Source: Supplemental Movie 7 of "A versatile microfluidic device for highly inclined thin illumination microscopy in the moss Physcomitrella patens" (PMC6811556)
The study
The authors test a shallow PDMS microfluidic device (15 µm deep channels chosen for most experiments) that holds living moss tissue against the glass, so that microtubules can be filmed near the cell surface by highly inclined illumination (HILO), including over long periods and during drug supply and washout.

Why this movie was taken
It is part of the long-term imaging test. Young leafy shoots (gametophores) were cut into small pieces, injected into the device and imaged immediately, with no drug and no liquid flow. The cells express GFP-tubulin under the native GCP4 promoter, which labels microtubules (shown in greyscale; the line made for this also carries a red histone marker, apparently not shown here). Single panel, single focal plane, 100x objective, one frame every 5 min; the printed clock runs from 00:00 to 33:15 (h:min). The sample was kept in cycles of 4 min light and 1 min dark. Scale bar 5 µm.

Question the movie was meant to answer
How are microtubules arranged in a gametophore cell after excision, and does their arrangement, or the cell itself, change over the following day and more?

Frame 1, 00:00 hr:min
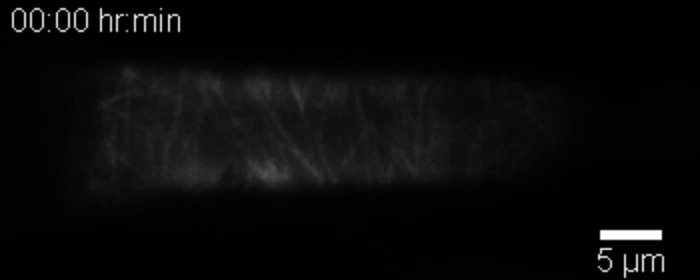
This is a living cell from a moss leafy shoot, filmed just after the shoot was cut up, with GFP-tubulin marking its microtubules at the surface facing the glass. In plant cells generally, these cortical microtubules form without a centrosome, at scattered γ-tubulin sites, and lie against the plasma membrane. They grow, shrink and turn over within minutes, while the array they make can persist much longer. The array guides cellulose synthase, so microtubules running across a cell favour hoops of stiff cellulose that resist widening and let turgor lengthen the cell.

Excision tests how stable this state is. In other work, cut *Physcomitrella* leaf cells often re-enter the cell cycle within a day or two and become tip-growing protonemal stem cells, a switch from diffuse growth to growth at one site.

For now the cell looks like an ordinary elongated shoot cell, about 38 µm long and 10 µm wide. Its sparse microtubules run mostly transversely or obliquely, some crossing, and no end shows a bulge or a focused microtubule cluster. The hazy brightness along the side margins is probably cortex curving out of focus. Whether this cell borders the cut, and whether it will reprogram, cannot be told yet.

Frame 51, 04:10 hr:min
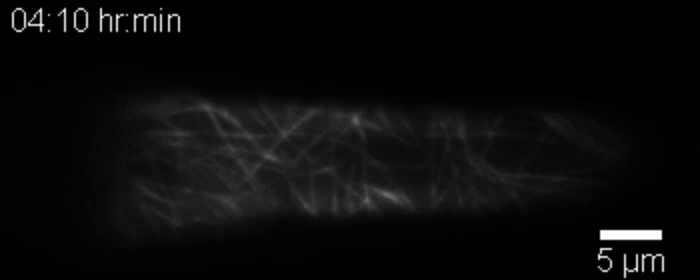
The cell is turning its cortical array away from transverse over hours while its outline stays essentially the same. At about 01:25 most microtubules still run steeply across the cell, about 75° from its long axis. By 02:45 they have tilted into a fairly uniform, parallel oblique set near 50°, still evident at 03:30 and the best ordered stage so far. By 04:10 that order has loosened: oblique microtubules of both slants cross and some run nearly lengthwise, so the average tilts further toward the long axis, but by mixing angles and not by a clean rotation of the whole set.

Individual microtubules probably do not swivel. More likely, new ones grow at different angles while older ones depolymerise, and shallow encounters bundle while steep ones cause shrinkage or crossovers. In *Arabidopsis*, katanin severing at crossovers can speed such reorientation. Wounding, altered wall tension or the new light regime could each be the trigger. The sharper filaments since the start may partly reflect better focus.

Neither end bulges or gathers a microtubule focus, so there is no sign of tip growth yet.

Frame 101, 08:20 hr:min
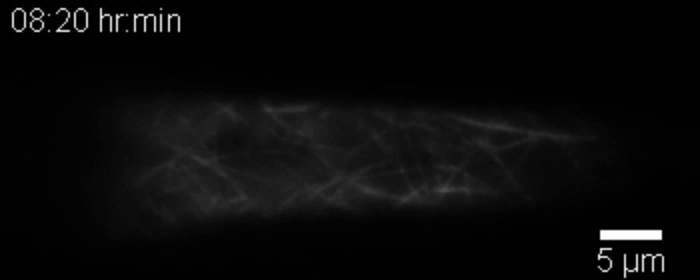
The cortical array briefly regains its steep order and then loses it, ending with a bias along the cell instead of across it. By 05:35 steep, nearly parallel microtubules, about 60° from the long axis, span most of the cell's width. Crossings and a few lengthwise microtubules break up that set by 06:15, and by 06:55 it has become an open mesh of mixed angles. From about 07:15 the average lies within roughly 20° of the long axis. At 08:20 the remaining microtubules are sparse and mostly shallow, with a long bundle running along one margin into the narrower end.

Repeated turnover probably lets whichever angle is locally favoured spread by bundling. In light-grown *Arabidopsis* hypocotyls, arrays also keep reorienting over hours, which varies the angle of cellulose deposition. A lengthwise array would stop reinforcing the cell against widening, but whether wall synthesis follows here is unknown. The dimmer filaments at 08:20 could mean less polymer, but a focus shift could also explain them.

The outline is unchanged and the lengthwise bundle has no accompanying bulge, so it is not evidence of tip growth.

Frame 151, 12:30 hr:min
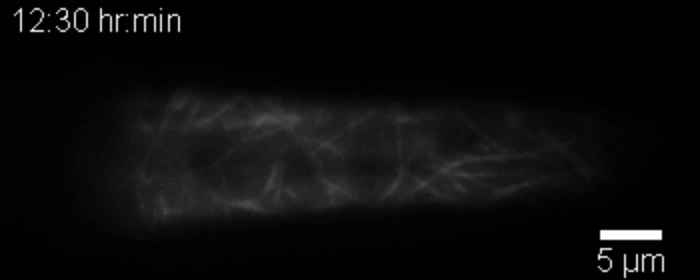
The cortex keeps rebuilding around a weak lengthwise bias, with no return to the transverse array of the first hours. Its microtubules favour different angles in different regions, and each local order lasts under an hour or so. At 09:00 a nearly lengthwise set fills the narrower end. By 10:25 long bundles run along one side margin, but by 11:50 straight oblique microtubules of both slants cross mid-cell. At 12:30 lengthwise bundles again fan toward the narrower end, while short, mixed fragments occupy the rest. Averaged over the cell, about half of the filament signal now lies within 30° of the long axis.

This fits local bundling repeatedly undone by turnover, with at most a loose cue, perhaps the cell's own elongated shape, favouring the long axis. Rounded dark patches, one skirted by a curved bundle at 09:45, may be chloroplasts pressed against the cortex. They could displace microtubules, though nothing here labels them.

Total GFP-tubulin signal stays nearly level over these first 12 h, so bleaching is an unlikely main cause of the dim filaments at 08:20. The narrower end's lengthwise sets come and go without a bulge, so half a day after excision nothing indicates tip growth.

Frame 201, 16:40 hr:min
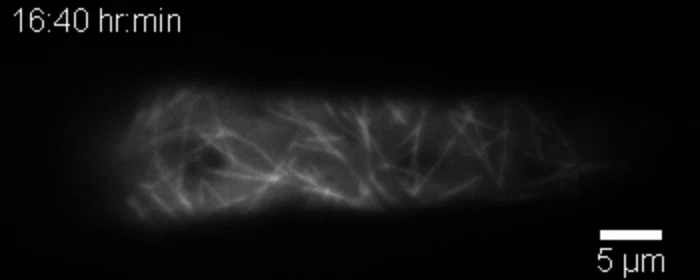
The cell starts to accumulate GFP-tubulin: its signal, level for the first 12 h, rises about 1.6-fold between 12:30 and 16:40, most in the broader half, in both diffuse signal and filaments. Bleaching cannot do this; stronger expression from the GCP4 promoter is likely, with thicker cytoplasm or better focus possibly adding. In the same study's movie of a regenerating leaf fragment, cells beside the cut brighten far more than interior cells, hours before they protrude. This is therefore probably the first sign of reprogramming here.

Some microtubules also gather into converging bundles. At 13:10 long lengthwise bundles follow one side margin, and by 13:55 a wavy one runs through the broader half, suggesting weak anchoring or pushing by organelles. Bundles meet in bright knots near one margin at 15:15 and again at 16:40, where several radiate from one spot; a short, bright bundle lies toward the narrower end at 16:00. Bundling and crossing probably form such knots; shared nucleation sites are possible but unlabelled.

Rounded dark patches shift between views while bundles curve around some, which supports mobile organelles. In *Physcomitrella*, chloroplasts can move along microtubules as well as actin. The knots neither stay put nor sit at a bulge, so they are not evidence of tip growth.

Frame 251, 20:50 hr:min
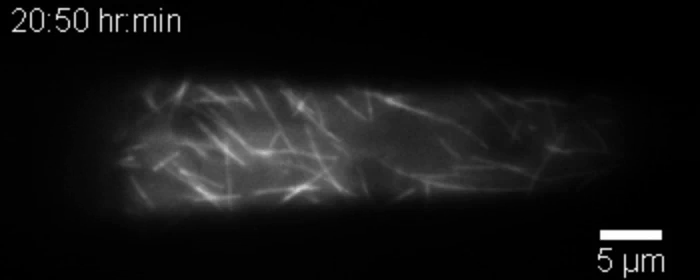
The cortex keeps dissolving its bundles, and its microtubules now sit more densely in the broader half than toward the narrower end. The radiating knot at 16:40 is gone by 17:20, replaced by short, mixed microtubules. Thick oblique bundles cross the broader half at 18:05, and another bright convergence forms at a different spot by 18:45 and is not maintained. This supports transient crossing and bundling over a lasting organising centre. By 20:50 the broader half holds many short, bright, mostly oblique pieces, while the narrower end has a few long, shallow ones. Severing or fresh nucleation could yield short pieces, but frames 5 min apart cannot separate them.

The denser half, with its diffuse tubulin, may have thicker cytoplasm or simply lie better in focus. The notch also vanished by 17:20, consistent with a focus effect.

Moss shoot cells can build a preprophase band before dividing. None appears in these views, nor a spindle, phragmoplast or bulge, so nearly 21 h after excision neither division nor tip growth is evident.

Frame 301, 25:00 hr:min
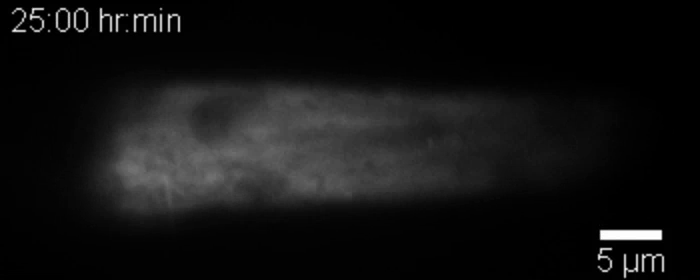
The cell has lost almost its whole visible cortical array within about 15 minutes, a far more abrupt change than the earlier reshuffling. Turnover continues as before until 24:40: crossing pieces crowd the broader half at 21:30, spread along the cell by 22:15, meet in a mid-cell cluster at 22:55, and form a dense mixed mesh by 24:20 that is still rich in bundles at 24:40. Many filaments remain at 24:45, only a scattered few at 24:50, and by 24:55 a single one stands out from the haze, as it nearly does at 25:00.

The diffuse GFP-tubulin stays about as strong while the filaments go, which fits polymer turning into free tubulin. Entry into mitosis is a plausible cause: plant cells generally clear cortical microtubules as a spindle forms, and here a spindle could lie deeper than this plane. No clear preprophase band preceded the loss, but most *Physcomitrella* cell types lack one (PMC9072379). No spindle is visible. A focus shift into the cytoplasm, or stress-induced depolymerisation, could look similar. Recovery of the array, or a phragmoplast, would help decide. The end shows no bulge.

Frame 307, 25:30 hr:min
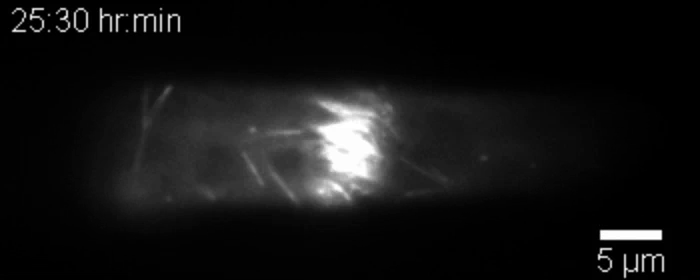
The cell is dividing: a dense microtubule structure, most likely a phragmoplast, has reached the surface at mid-cell by 25:30. Until 25:10 the cortex stays almost bare over diffuse GFP-tubulin. From 25:15 the diffuse signal drops and short microtubules appear, with scattered pieces around mid-cell at 25:25. Within the next 5 min a bright mass spans nearly the whole width, its resolvable bundles running mostly lengthwise or obliquely, as expected across a future division plane.

The fall in diffuse signal fits free tubulin being built into polymer. In other plant cells, phragmoplasts grow outward from between daughter nuclei, guiding vesicles to the cell plate, so this one probably expanded from deeper into view. A spindle pressed near the cortex is less likely; saturation hides any midline gap, and chromosomes are not shown.

This strongly favours mitosis over focus loss or stress for the array loss at 25:00. Excision may have prompted cell-cycle re-entry, but a young shoot cell could divide anyway, and no end bulges.

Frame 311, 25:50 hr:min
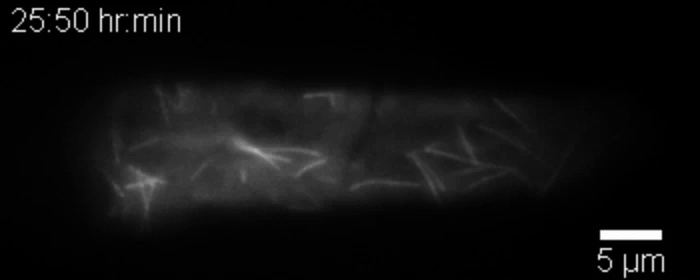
The cell is finishing cytokinesis: its phragmoplast is dismantled at the surface within about 15 min, confirming that the mid-cell mass was a phragmoplast. At 25:35 it forms a band across the full width, its short bundles running roughly lengthwise and already thinner in the middle than near both side margins. By 25:40 it has split into clusters, by 25:45 essentially one remains at one margin, and by 25:50 none does. This centre-to-margin loss fits known phragmoplasts, which depolymerise where the plate is built and persist at the growing edge until it meets the parental wall. The last cluster suggests that side finished later.

A faint dark line now crosses the old site, with microtubules on either side apparently stopping near it, so it is probably the new cross wall; no membrane or wall marker proves this.

Both prospective daughters are rebuilding cortical arrays, still sparse and mixed in angle, presumably partly from released tubulin. Division leaves the outer outline unchanged, without a bulge.

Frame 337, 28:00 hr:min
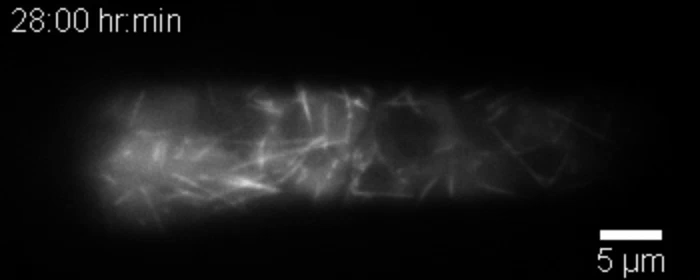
The two daughters are rebuilding separate interphase arrays, with the recovery fast at first: 20 min after the sparse, short microtubules of 25:50, bundles run through both halves at 26:10, and turnover then resumes. The dark line at mid-cell sharpens by 26:55 and stays fixed in place, tilted about 20° from transverse, with most microtubules ending near it or fanning away from it. This strengthens the reading of a new cross wall, since a lasting barrier would keep the two cortices apart.

Microtubules and bright spots concentrate beside this line from 26:35, including steep bundles nearly parallel to it at 26:55 and 27:15. They may reflect nucleation or bundling near the new wall, or cortex seen edge-on where it folds inward.

Neither daughter holds one angle; the broader one shows a long lengthwise bundle at 27:40 that is replaced by shorter pieces at 28:00. Its stronger diffuse signal could be thicker cytoplasm or better focus, so unequal fates cannot be inferred. The rounded dark area near the wall in the narrower daughter at 28:00 could be a chloroplast, vacuole or nucleus. The broader daughter's outer end may already lie about 1 µm farther out than before division, but with no distinct bulge, so focus could still explain it.

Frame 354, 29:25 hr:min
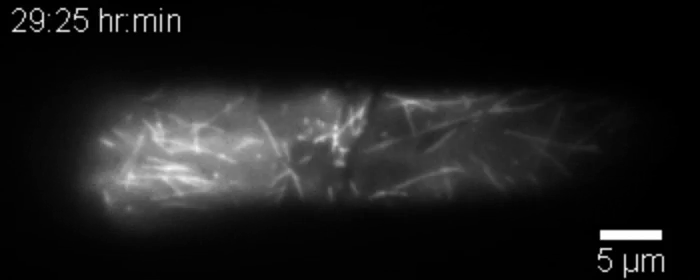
The two daughters keep separate interphase arrays, and a recurrent microtubule-rich zone now marks mainly the broader daughter's side of the new wall. A bright cluster there at 28:15 becomes a steep band by 28:30 and a large tangle by 28:40. It breaks into shorter pieces by 28:55, thins by 29:10, and at 29:25 bright dots and short rods lie nearer the opposite side margin. Because it keeps re-forming and moving along the wall, it is probably local nucleation or bundling rather than a fixed organiser. Cortex folding inward at the wall could add brightness, but would not by itself explain such shifts.

Elsewhere, the narrower daughter carries sparser, longer microtubules, while the broader one gathers short, roughly lengthwise bundles in its outer half by 29:25. GFP-tubulin rises again, by about a third in the broader daughter and less in the narrower one. Rounded dark patches appear and shift in both daughters, with diffuse tubulin squeezed between them at 28:15, so mobile chloroplasts now seem likelier than a nucleus for the patch at 28:00.

The broader daughter's outer corner has crept to nearly 2 µm beyond its pre-division position while the wall has not moved, so slow growth there is likely, although no narrow bulge or apical focus is visible.

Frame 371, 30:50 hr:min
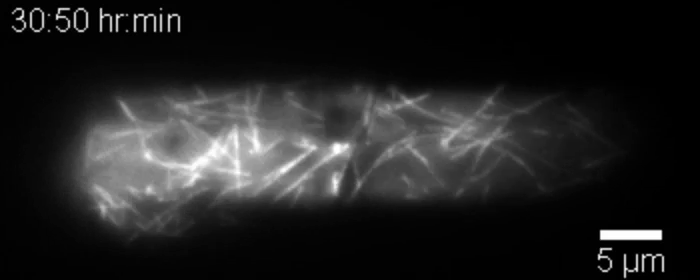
The broader daughter keeps growing slowly at its outer end, whose corner begins to change shape. Since 29:25 the end has advanced roughly another 0.5–1 µm from the stationary wall, putting it more than 2 µm beyond its pre-division position. From 29:40 through 30:50, short microtubules are repeatedly resolved in the corner, slightly beyond the line of the adjoining side margin. Haze already lay there at 29:25, so better focus may add to the effect, but the steady advance argues for growth, the first in this cell. No stable microtubule focus marks a tip.

The daughters keep turning over separate arrays without a shared angle. The wall-side zone in the broader daughter keeps relocating: it sits near one side margin at 29:40, forms a band along the wall at 30:20, then moves back toward that margin at 30:35. By 30:50 parallel oblique bundles run toward bright spots beside the wall, supporting recurrent bundling or nucleation there. The narrower daughter now carries a denser crossing mesh, so its sparseness was temporary. Its rounded dark area beside the wall lasts from about 29:55 to 30:20, longer than a fleeting organelle pass, so a nucleus or vacuole remains possible.

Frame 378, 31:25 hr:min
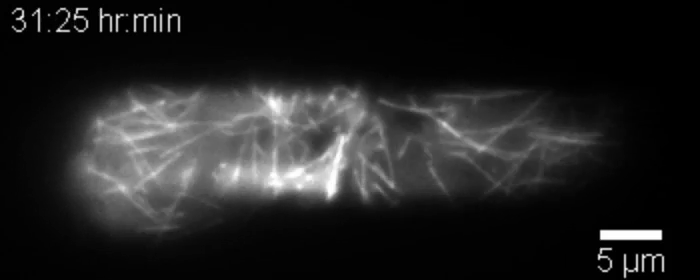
The broader daughter now holds its microtubule-rich zone against one stretch of the new wall, beside one side margin, for about 25 min, longer than its recent wandering. A thick bundle converges there at 31:00, becomes a compact mass by 31:10, breaks into spots and short rods by 31:20, and by 31:25 includes a steep bundle along the wall and a band along the side margin. The contents turn over while the place persists, which suggests locally favoured nucleation or bundling rather than one stable structure.

From 31:10 a rounded dark area sits next to it, crossed and skirted by microtubules and shrinking by 31:25. A chloroplast or vacuole pressing on the cortex could help crowd microtubules to that side.

The outer end gains too little since 30:50 to resolve, as expected for growth of about half a micrometre per hour, and it keeps the reach it had gained. Microtubules spread across the whole rounded end by 31:25 without a focus, so the growth is broad and not organised like a protonemal tip. The narrower daughter keeps a changing, sparser mesh with no common angle.

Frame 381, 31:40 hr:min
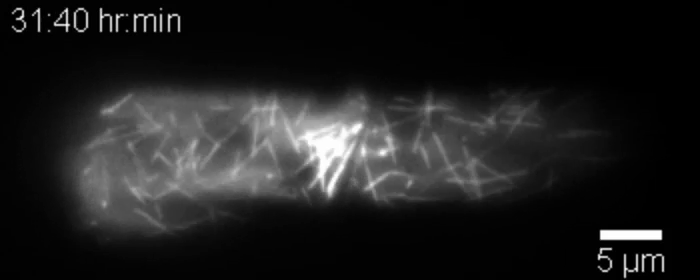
The broader daughter dismantles its wall-side microtubule zone and builds a denser one within about 10 min. The steep bundle of 31:25 becomes a fan joined at one apex by 31:30, and by 31:35 only spots and short rods remain around a rounded dark area. At 31:40 a saturated mass of thick bundles fills mid-width beside the wall, some reaching toward the same margin, so the stretch favoured for 25 min was not fixed.

The dark area has given way to the mass, with only a smaller dark patch left on its outer side. An organelle moving off could therefore have freed cortex for new bundling, or preformed deeper bundles could have moved into view; 5 min sampling cannot separate these from rapid local nucleation.

Both daughters keep their other cortical microtubules, now mostly short and mixed in angle, and the mass lies on one side of the wall, so a second division is unlikely. The broader daughter's outer corner now flares farther past the adjoining side margin, about 3 µm beyond its pre-division reach, still without a microtubule focus.

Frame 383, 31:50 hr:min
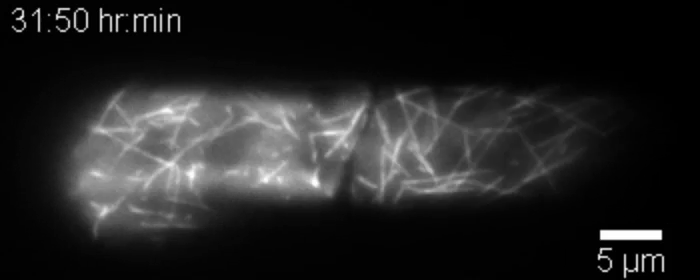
The broader daughter disperses the dense mass of 31:40 within 5 min, so that was another brief assembly and not the start of a lasting structure. At 31:45 only a steep bundle remains along the wall, while bright convergences lie farther out, one radiating in the outer half. A rounded dark area is again beside the wall, which fits a mobile organelle alternately covering and freeing cortex. By 31:50 it has largely gone and a few bundles meet the wall near the other margin. Depolymerisation or bundles leaving the focal plane could each explain such rapid loss.

The outer half still has a radiating cluster at 31:50, about 2 µm from the earlier one; whether it is the same one is uncertain. The narrower daughter changes to longer, crossing microtubules, with lengthwise bundles along one margin.

The wall now shows as a clear dark gap, wider at one margin, that no microtubule visibly crosses. The daughters' cortices may curve away from the glass there. The broader daughter's outer end goes on advancing by a fraction of a micrometre, and its corner flares a little farther past the side margin, so the slow growth continues.

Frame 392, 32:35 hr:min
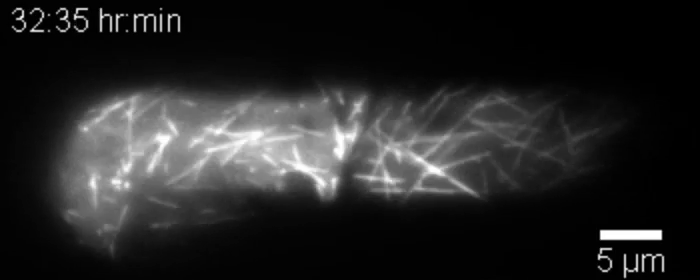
The broader daughter's outgrowth is speeding up. Its outer end and corner have advanced about 1 µm since 31:50, three times the pace of the first hours after division, while the new wall has not moved, so neither drift nor a brief focus change explains it. The end now lies about 4 µm beyond its pre-division position, and the corner flares more than 3 µm past the line of the adjoining side margin. Turgor pushing on locally loosened wall could produce this, as when cut moss shoot cells start tip growth. The short microtubules and spots in the corner form no lasting focus, as established protonemal tips usually do.

Beside the wall, the same daughter again rebuilds thick bundles at 32:05, holds a steep one at 32:20, loses it by 32:30 and has another by 32:35. A rounded dark area, ringed by tubulin signal at 32:30 and skirted by a curved bundle at 32:35, fits an organelle shaping the local array. The narrower daughter keeps reshuffling, without outgrowth.

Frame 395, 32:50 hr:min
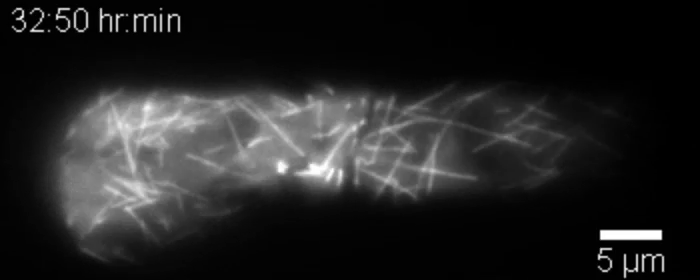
The broader daughter keeps extending, adding about half a micrometre at its outer end by 32:50 while the wall stays in place. So small a gain could be focus if it stood alone, but it continues a steady advance. Cortical microtubules fill the corner in every view from 32:40, while the sideways flare no longer widens, so growth is now mainly along the cell. Short microtubules of mixed angle line the swelling, and a cluster gathers at its base by 32:50, not at its apex. This looks more like a broad bulge than a tip organised around a microtubule focus, and whether it will become a protonemal tip remains open.

The same daughter loses its thick wall-side bundles between 32:40 and 32:45, leaving a thin bundle bent around a rounded dark area, then rebuilds them near one margin at 32:50 as that area fades. At 32:45 the narrower daughter briefly carries steep, bright bundles on its own side of the wall, so both daughters can concentrate microtubules there.

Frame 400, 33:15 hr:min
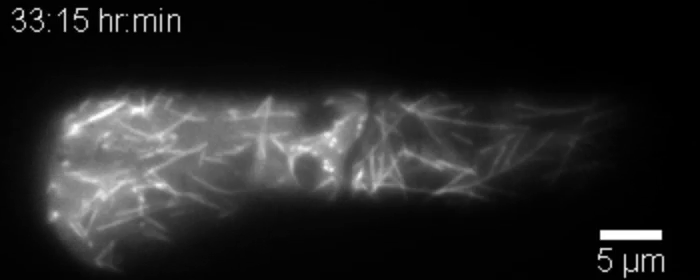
The broader daughter is still extending along its whole rounded end. The end lies roughly 1 µm farther out at 33:15 than at 32:50, mostly gained by 33:05 and then kept, while the new wall stays in place. This brings the advance since before division to about 5 µm, so growth is well supported. Crossing microtubules and scattered spots at the margin fill the swelling without one apical focus, so it remains a broad bulge whose conversion to a protonemal tip is unproven when the movie ends.

Beside the wall, this daughter replaces the thick fan of 32:55 with lengthwise bundles at 33:00, oblique ones at 33:05, and finally bright dots squeezed between two rounded dark areas. This again fits organelles confining a rapidly renewed array. The narrower daughter keeps reshuffling, with steep microtubules beside the wall by 33:15 but no outgrowth.

Over 33 h, then, the cell lost its transverse array for a loosely lengthwise, mixed one, accumulated GFP-tubulin, divided, and grew out from one daughter.

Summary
Cortical microtubules in this moss shoot cell continually renew a non-centrosomal array at the membrane, so local bundling and turnover can change its direction without changing cell shape. After excision the array was sparse and mainly transverse (00:00). It became parallel and oblique by 02:45, mixed by 06:55, and then stayed loosely lengthwise and patchy. From about 12:30 the GFP-tubulin signal climbed, doubling by 24:00. Between 24:40 and 24:55 the cell cleared almost all cortical microtubules on entering mitosis. A phragmoplast appeared at mid-cell by 25:30, was lost from the centre outward, and had gone by 25:50, leaving a dark line that is probably the new cross wall. The two daughters rebuilt separate interphase arrays, and the broader one repeatedly concentrated microtubules beside the wall (28:00, dense at 31:40). Its outer end crept outward at roughly 0.3–0.5 µm/h over the first hours after division, then at about 1.5 µm/h from about 31:30, reaching about 5 µm by 33:15. The narrower daughter showed no outgrowth.

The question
The movie answers this clearly for arrangement and division, and well for growth. Microtubules start mainly transverse, turn oblique (02:45) and lose their common order by about 07:00; afterwards they reshuffle within an hour or so around a weak lengthwise bias that lasts until division. The cell itself changes: cortical loss by 24:55, the phragmoplast at 25:30–25:45 and separate arrays beside a persistent dark gap (28:00, 33:15) show division. The outer end of one daughter moves away from a stationary wall (28:00, 31:40, 33:15), so drift does not explain it, although focus may add to the earliest part. Conversion to a protonemal tip cell is not shown. One cell without an intact-shoot control cannot show that excision caused these changes.

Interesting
1. GFP-tubulin began to rise about 12 h before division, in diffuse signal and filaments alike. In the same study's leaf-fragment movie, cells beside the cut brighten far more than interior cells before protruding, so the GCP4 promoter may switch on early in reprogramming. The rise is clear; its cause is a guess, since cytoplasm thickness and focus were not measured. A second, constant reporter and GCP4 transcript counts in cut and intact shoots would test this.

2. The broader daughter repeatedly rebuilt bundles beside the new wall, often around rounded dark areas (28:00, 31:40, 33:15). The recurrence is clear; local nucleation, or organelles crowding microtubules, is a guess. Imaging γ-tubulin, EB1 and chloroplast autofluorescence at second-scale intervals could separate these.

3. Here division came before visible outgrowth, whereas in isolated leaf cells tip growth usually came first (85 of 91 cells, PMC5432521). Only one daughter grew, broadly and without a lasting apical microtubule focus. Wall loosening might precede tip organisation, or outgrowth might have begun earlier outside the focal plane. Confidence is high for growth and low for fate. Longer z-stacks with wall, actin and protonemal-fate reporters, mapping the cut edge, would test this.

